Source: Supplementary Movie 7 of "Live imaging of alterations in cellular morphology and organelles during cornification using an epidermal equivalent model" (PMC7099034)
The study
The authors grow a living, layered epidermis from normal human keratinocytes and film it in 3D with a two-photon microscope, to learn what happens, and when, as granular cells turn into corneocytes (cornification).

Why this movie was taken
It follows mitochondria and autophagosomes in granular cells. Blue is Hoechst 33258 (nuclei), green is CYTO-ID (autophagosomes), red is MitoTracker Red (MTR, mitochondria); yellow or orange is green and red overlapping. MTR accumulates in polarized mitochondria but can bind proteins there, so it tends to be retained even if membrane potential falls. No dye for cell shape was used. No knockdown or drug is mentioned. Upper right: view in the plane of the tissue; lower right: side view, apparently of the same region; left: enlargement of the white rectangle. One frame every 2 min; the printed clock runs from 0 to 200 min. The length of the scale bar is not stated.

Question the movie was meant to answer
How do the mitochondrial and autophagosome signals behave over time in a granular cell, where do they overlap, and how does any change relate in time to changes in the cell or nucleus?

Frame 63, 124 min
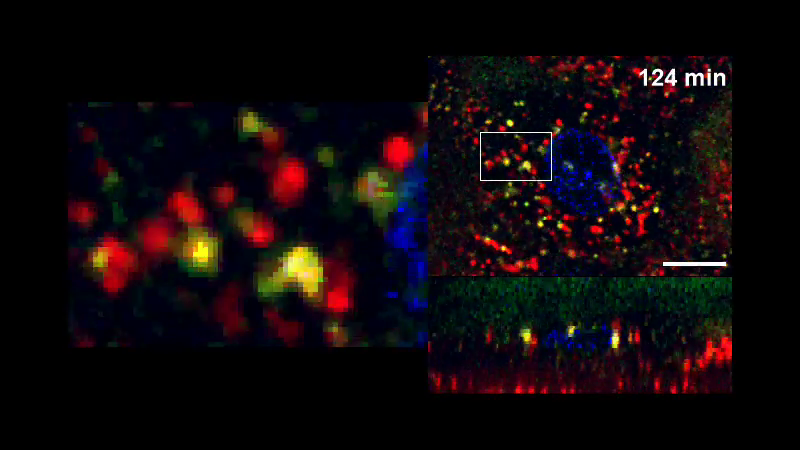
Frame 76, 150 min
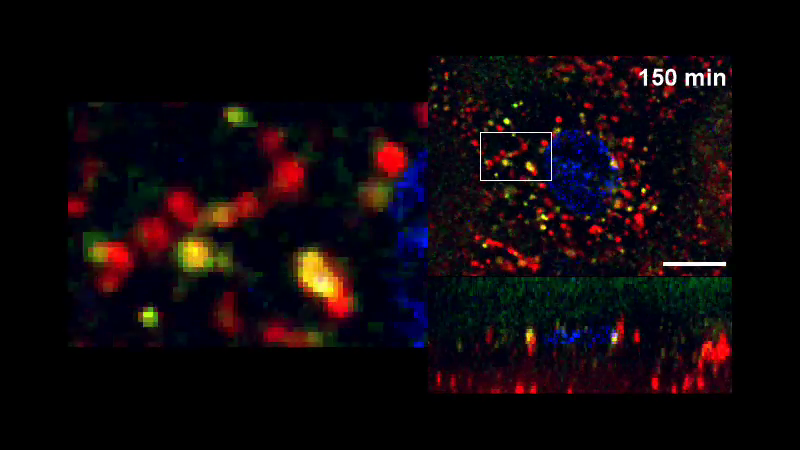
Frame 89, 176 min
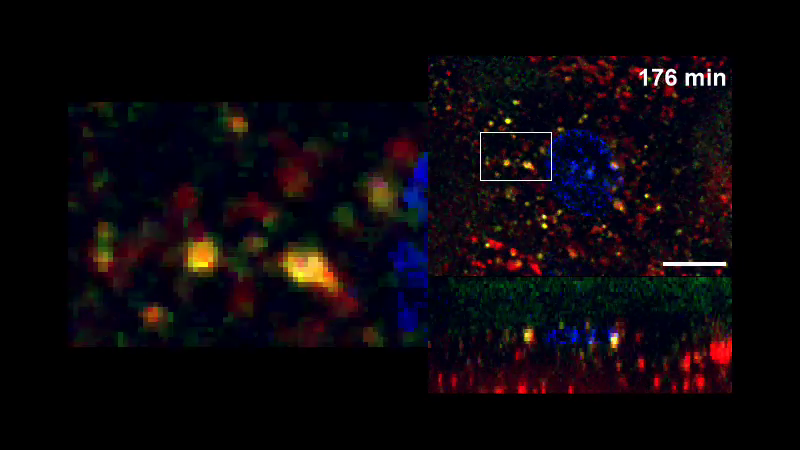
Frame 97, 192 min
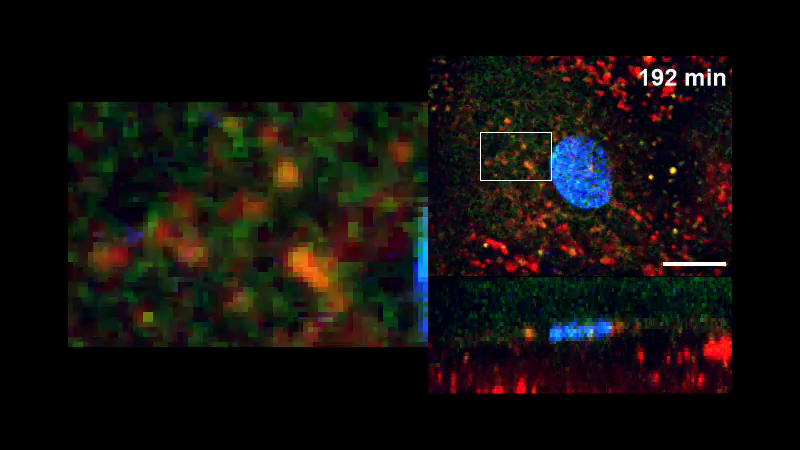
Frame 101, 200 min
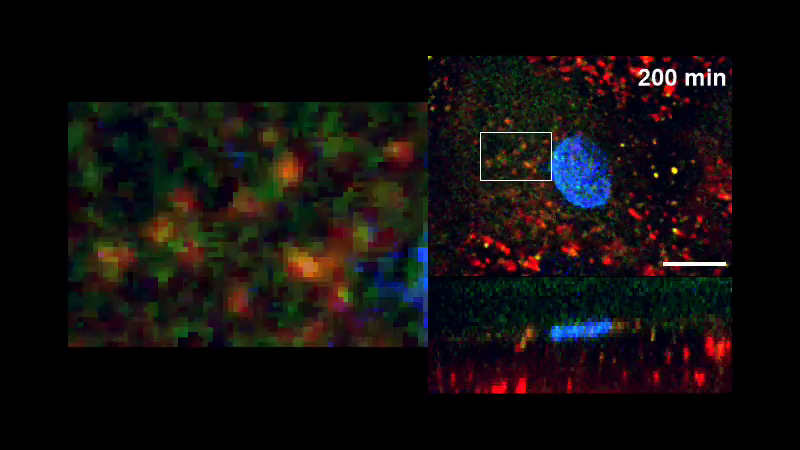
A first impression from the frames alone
Nucleus transiently thickens, then collapses in both height and area. Seen: in side view the nucleus is thin at 176 min, visibly taller at 182 min and a thin tilted plate at 188 min. The notes give about 40% less area than at 176 min and about half the height of 184 min. Inference: swelling or rounding, perhaps from loss of cytoskeletal or envelope tension or osmotic entry, precedes rapid expulsion of nuclear water and compression by the flattening cell. Loss on both axes implies real compaction, not mere squashing at constant volume. The side view may be a single slice, so thickness needs volume data.

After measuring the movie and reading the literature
Dying skin cell's nucleus thickens, then flattens
Just before a granular skin cell becomes a dead surface cell, its nucleus becomes taller and usually narrower for several minutes and then collapses into a thin, bright plate, which the source paper already describes.

No true volume can be measured from these movies, and nothing in them tests a cause. What can be tested is shape. In the last half hour of this film one granular cell becomes a corneocyte. Its nucleus is about 2.5 µm thick in side view until 176 min, about 4.4 µm at 184 min, and a 2.0-2.4 µm plate from 188 min. The rise is about three optical slices and lasts only a few frames. Brightening does not explain it: side-view intensity is unchanged at 184 min, when a hollow rim outlines the taller nucleus, and it triples only as height falls.

The same measurement in five more cells, from Movies 2, 5, 6 and both halves of Movie 11, gives a tall phase above every baseline frame and a final height below baseline in six of six cells. Two of two neighbouring nuclei that do not cornify keep their thickness. Against this, moment height in some early dim frames of the main movie is as large as the peak, so there the claim leans on the repeats and on the more robust half-maximum width.

The first reader's joint collapse of height and area needs narrowing. In the main cell 25% of the area is lost while height is rising, and about 4% more as height halves. At peak height 60% or more of the area loss has happened in five of six cells; Movie 6 shows none, but its nucleus is too faint and uneven for reliable area. Area times height is near baseline at the peak in four of six cells (0.98-1.17) and raised in Movies 5 and 6 (about 1.5). So rounding may suffice in some cells, with swelling possible in others. It then falls to 0.26-0.63 of baseline in the five reliable cells. Net compaction is therefore supported as a proxy. Water entry, water expulsion, tension loss and pressing by the cell remain untested.

The source paper reports the event. Its text says cells and nuclei temporarily expand in z just before flattening, that nuclei shrink in xy during the same period, and that Hoechst then rises. Figs. 1, 2 and 6 and Supplementary Fig. 5 show it, and Fig. 5 plots durations. Fig. 4b, the figure of this movie, shows only mitochondria at 172 and 176 min. The nearest outside result is a 68.5% nuclear volume loss in cultured rat keratinocytes (PMC8184862). What is left is a rough ordering of area and height loss, so I score this as an ordinary, already published feature of cornification.

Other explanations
(1) Hoechst brightening widens the profile (0.03): tested; peak intensity is unchanged at 184 min, a hollow rim is visible, and height falls as brightness triples. (2) A different slice, drift or tilt (0.03 as main cause): profile centre moves under about 2 px from 176 to 184 min, and six of six cells behave alike while neighbours do not; the centre shifts about 5 px upward at 186-190 min, so the final numbers could be affected. Full-stack test not possible. (3) First step is mainly rounding at constant volume (0.5): area x height at peak 0.98-1.17 in four of six cells. (4) First step includes real swelling (0.45): 1.48 and 1.52 in Movies 5 and 6, 1.16-1.33 here, but within about two z-slices of error and Movie 6 is faint. (5) Second step is squashing at constant volume (0.05): area should grow as height falls; it does not in five of five reliable cells. (6) Thresholding overstates area loss: partly true, 19-22% against 28-37%.

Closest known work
Nearest: PMC7099034 (the source, opened): same nuclear and cellular z-expansion, xy shrinkage, flattening and Hoechst rise; differs only in having no nuclear volume proxy. PMC8184862 (opened, passages): nuclear volume falls 68.5% on average, within 40 min, in live differentiating rat keratinocytes, and needs actomyosin; same volume loss, but monolayer, 15-20 min frames, no prior thickening in passages read. PMC9102150 (opened, passages): bulk water rises in isolated dying SG1 cells with little thickness change; bears on swelling, no nuclear size. PMC5919969 (opened, passages): calcium rise precedes cornification and cell volume loss; no nuclear thickening in passages read. PMC10744242 (review, passages): SG1 depth falls from 5 to 2 µm. Left as new: only a rough order and volume proxy.

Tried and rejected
Fixed-level side-view height: follows brightness and noise, no clear peak. Integrated Hoechst as a conservation test: about 20% of nuclear pixels saturate after 188 min, green bleeds in and displayed signal rises about 3.6-fold, so it is uncalibrated. Before about 125 min the faint nucleus gives unstable area (3134-5215 px). FWHM drops out when only one rim of a hollow nucleus passes half-maximum (Movie 2 f16, siFLG f5, several Movie 6 frames), so moment height was used across movies. My first wording, that area contraction is 'largely complete' before height collapse, was too strong: 0.60-0.70 in siFLG and Movie 5, and none in Movie 6. Cannot be run here: 3D segmentation, lamin or histone markers, volume dye, channel or actomyosin block. First script failed on an import.

